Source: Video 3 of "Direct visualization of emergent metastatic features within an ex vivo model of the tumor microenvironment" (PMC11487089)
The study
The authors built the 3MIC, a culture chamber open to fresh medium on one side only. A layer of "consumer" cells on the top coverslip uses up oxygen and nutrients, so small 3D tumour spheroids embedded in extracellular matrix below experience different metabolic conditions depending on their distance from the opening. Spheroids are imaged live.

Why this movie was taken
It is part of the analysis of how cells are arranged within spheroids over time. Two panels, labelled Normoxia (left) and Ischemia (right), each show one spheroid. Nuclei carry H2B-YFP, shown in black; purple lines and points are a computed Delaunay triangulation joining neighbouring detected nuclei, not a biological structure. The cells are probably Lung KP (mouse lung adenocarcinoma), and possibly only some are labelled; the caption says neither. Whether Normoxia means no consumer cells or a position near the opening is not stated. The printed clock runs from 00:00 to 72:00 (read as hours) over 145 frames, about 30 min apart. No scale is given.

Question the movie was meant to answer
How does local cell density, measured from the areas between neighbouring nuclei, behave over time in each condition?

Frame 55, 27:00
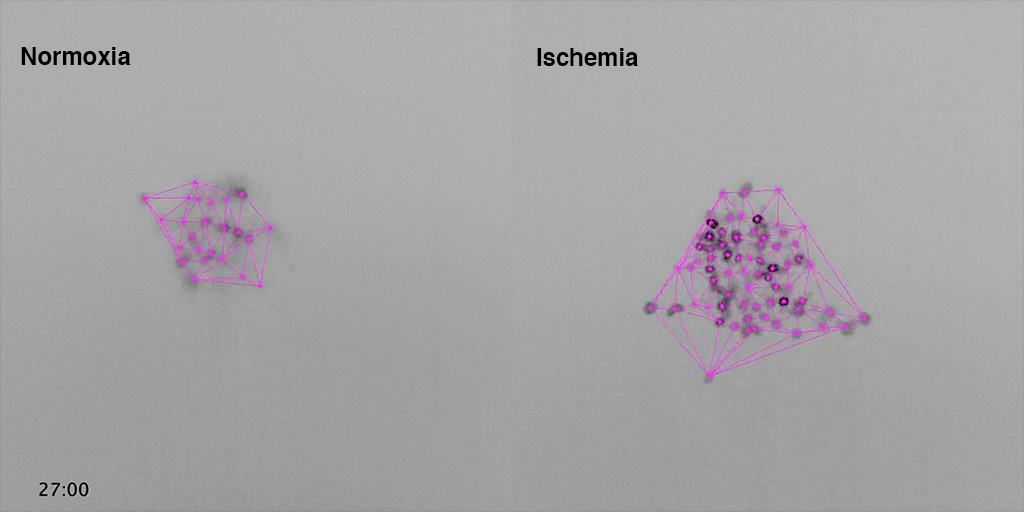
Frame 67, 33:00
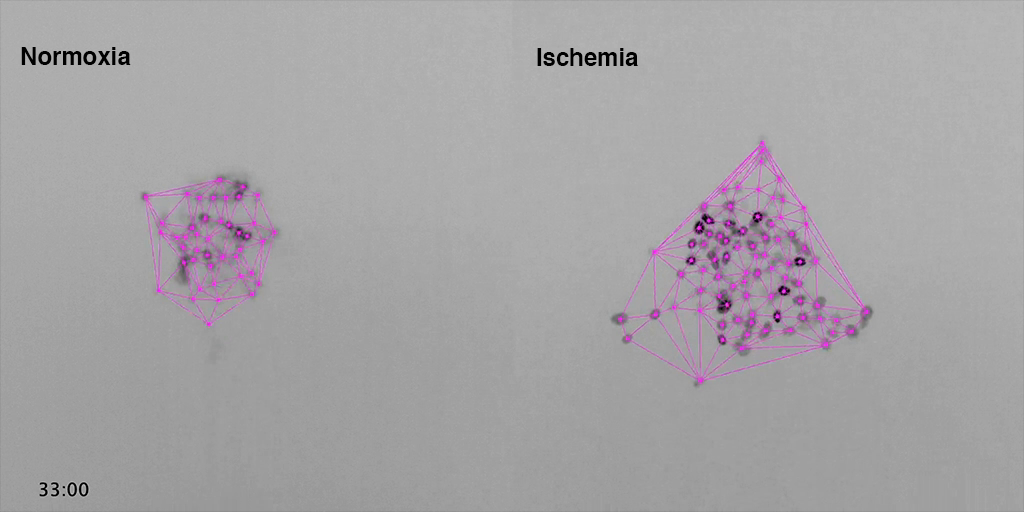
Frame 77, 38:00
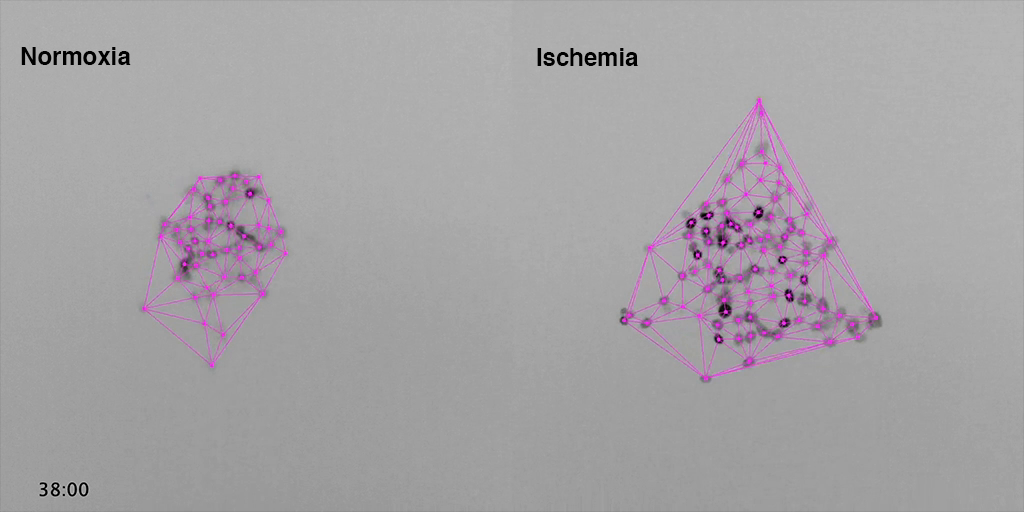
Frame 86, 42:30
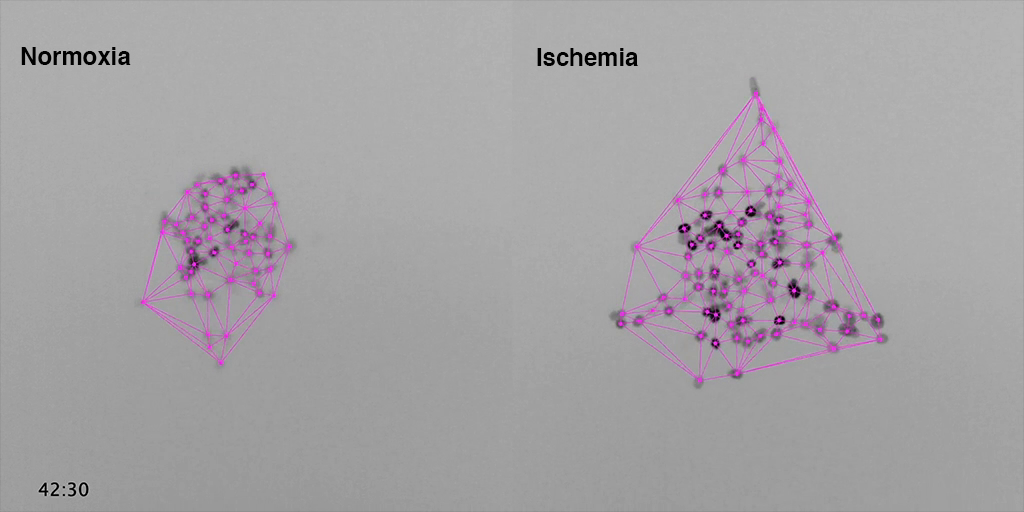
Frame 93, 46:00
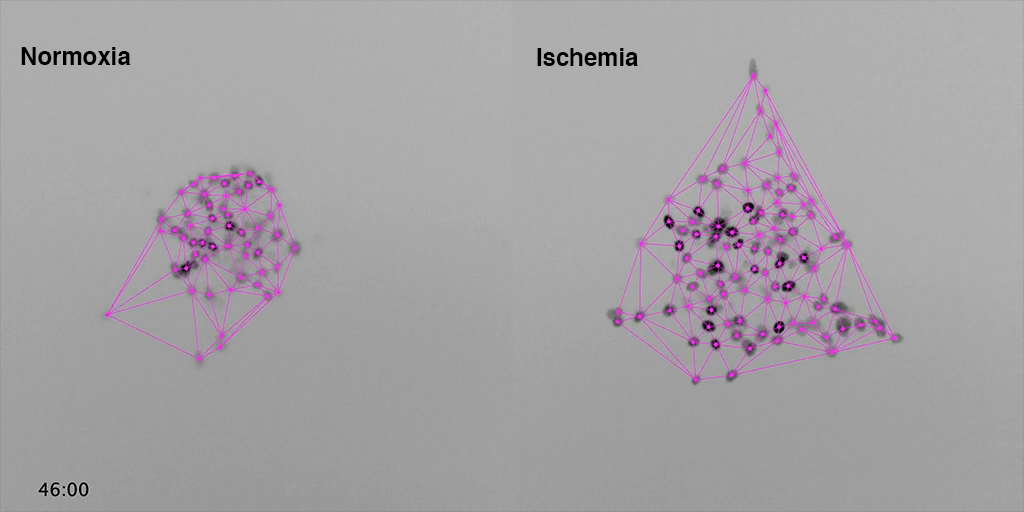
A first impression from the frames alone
Isolated cells burst out and then arrest for a day or more, while grouped fronts keep advancing. Seen: the lone ischemic nucleus moves fast before 24:00, then stays within about one nuclear diameter from about 27:00 to at least 57:00. The far normoxic nucleus advances about three diameters by 45:00, makes a small excursion, then is almost fixed from 48:30 to 72:00. Another normoxic outlier steps out by 59:30 and stays there. Over similar hours, the grouped ischemic front on the first leader's flank keeps advancing to the end, and the opposite pair also moves farther out. Inference: sustained invasion may need neighbours nearby (traction, shared matrix remodelling, signals) even where cohesion is lost, so isolation itself may stop a cell in either medium. Alternatives are local matrix trapping, quiescence, or slow death without visible nuclear breakup. The notes record the pauses one by one, but not this common rule.

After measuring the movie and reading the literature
Lone tumour cells run, then mostly settle
Three tumour cells that left their cluster ran outward while already alone and then sat nearly still for about 12 to 40 hours; in the starved cluster lone cells were somewhat slower on average, but some kept moving and some grouped cells stopped, so being alone is not shown to be the cause.

What is seen. All three named outliers run outward and then nearly stop. The lone ischemic nucleus covers 28 and 21 px in two 4-h windows, then a net 4 px from 30 to 57 h. The far normoxic nucleus runs, backtracks, runs again, then moves a net 3 px from 48.5 to 72 h. The right normoxic one hops twice and settles after 60 h. These are stops within about one nuclear diameter, and drift does not explain them. They were, however, picked for stopping.

What is untested. No neighbour was removed, and there is no membrane, matrix or viability signal, so cause cannot be read from this movie.

What supports the first reader. In the ischemic spheroid isolated nuclei really are slower. Among outer nuclei, 15 of 52 isolated windows are near-still against 9 of 67 close-neighbour windows; 6 of 52 are fast against 21 of 67. Over all ischemic nuclei the near-still difference is 0.11 (CI 0.02 to 0.21), and the hull correlation (rho -0.30) survives removal of the lone cell or the named fronts. Of four ischemic nuclei isolated for 16 h or more, three slow to near rest.

What speaks against it. In normoxia the correlation is near zero and the near-still difference has a CI including zero, so a rule for both media is not shown. All three outliers ran while already alone. Neighbours arriving within 17-23 px did not restart the ischemic cell. Two grouped nuclei stalled for about 16 h. The fourth long-isolated ischemic nucleus kept moving for 28 h. Crowding inflates steps through identity swaps, the per-track hull result is borderline (p 0.057), and Video 2 gives the opposite sign, though as a weak test. Isolation therefore does not stop a cell at once; a delayed effect in ischemia remains possible.

Other movies. In Video 1 one ischemic cell detaches near 49 h, travels about 120 px alone in roughly 6 h and is then fixed for 11 h as a compact spot; a second rounds up and stays. Run then arrest recurs once clearly, and rounding keeps quiescence or death open.

Paper and literature. The paper reports heterogeneous tracks and ischemic persistence, not arrest after a run. Glioblastoma cells are known to run from spheroids and slow once away (PMC9424244). The movie adds a small instance of that, plus an ischemic association needing many spheroids.

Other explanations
1. Neighbours help sustain invasion in ischemia, with a delay of hours. For: the ischemic figures above; 3 of 4 long-isolated ischemic nuclei settled. Against: one spheroid; per-track hull p 0.057 (outer p 0.042); no relation to third-neighbour distance (hull rho 0.07, p 0.53); identity swaps inflate steps where nuclei are crowded; V2 opposite (rho 0.24, p 0.07, 30 tracks, weak test); the arrested cell was not restarted. About 20%. As one rule in both media: about 5%.
2. Dying outliers. For: V1 runner ends as a small bright compact spot and a second detached cell rounds and stays within about 10 px for 21 h; the right normoxic outlier is faint, contrast 7.0 to 5.9 over 39-65 h. Against: lone ischemic 22 to 26 and far normoxic 10 to 18.5 do not fade; no fragments seen. About 30% for at least one outlier; overlaps with the best explanation.
3. Matrix confinement or escape from a spheroid-driven outward bias. Precedent PMC9424244; untested here. About 40% as a contributor.
4. Artefact of drift, detection or frame repeats. Stalls are in the raw nuclei, with others moving. About 3%.
5. Movement out of plane hidden in 2D views. About 8%.

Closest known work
Nearest: PMC9424244 (opened, passages). Glioblastoma cells leaving spheroids in Matrigel move fast and radially, then 'slow down' once they escape the spheroid's field. Same: run, then slowing away from the spheroid. Differs: cell type, no ischemia, slowing not day-long arrest, explained by a radial bias. Left as new: day-long arrest of a few lung tumour cells, and a one-spheroid ischemic link to nearest-neighbour distance.
PMC4791242 (opened, passages): fibrosarcoma cells at spheroid edges move persistently, dispersed single cells randomly. Differs: no run-to-arrest histories.
PMC3367809 (opened, passages): neural crest model; chain cells faster and more directional than individuals, and leader-follower contact aids persistence. Same as the proposed rule; differs in being a model of embryonic cells.
PMC7281339 (opened, passages): pancreatic spheroids, single and collective modes; nothing on arrest in those passages.
PMC2913244 (not opened, abstract only): contact stabilises protrusions in neural crest clusters.

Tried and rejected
Drift as the cause of stillness. A neighbour-distance correlation in normoxia. Third-neighbour distance (none in ischemic hull or outer nuclei). The lone cell or two named fronts as sole source of the ischemic correlation (weakens, remains). My first argument that most near-still windows have close neighbours (90% and 83%): dropped, since most nuclei have close neighbours; rates compared instead. V2 replication (fails; the detection did not hold its visible three-nucleus chain, so a weak null). V4 (not testable). Exact frame repeats in the main movie: none. V1 blob tracking mis-picked several frames; checked by eye and redone.

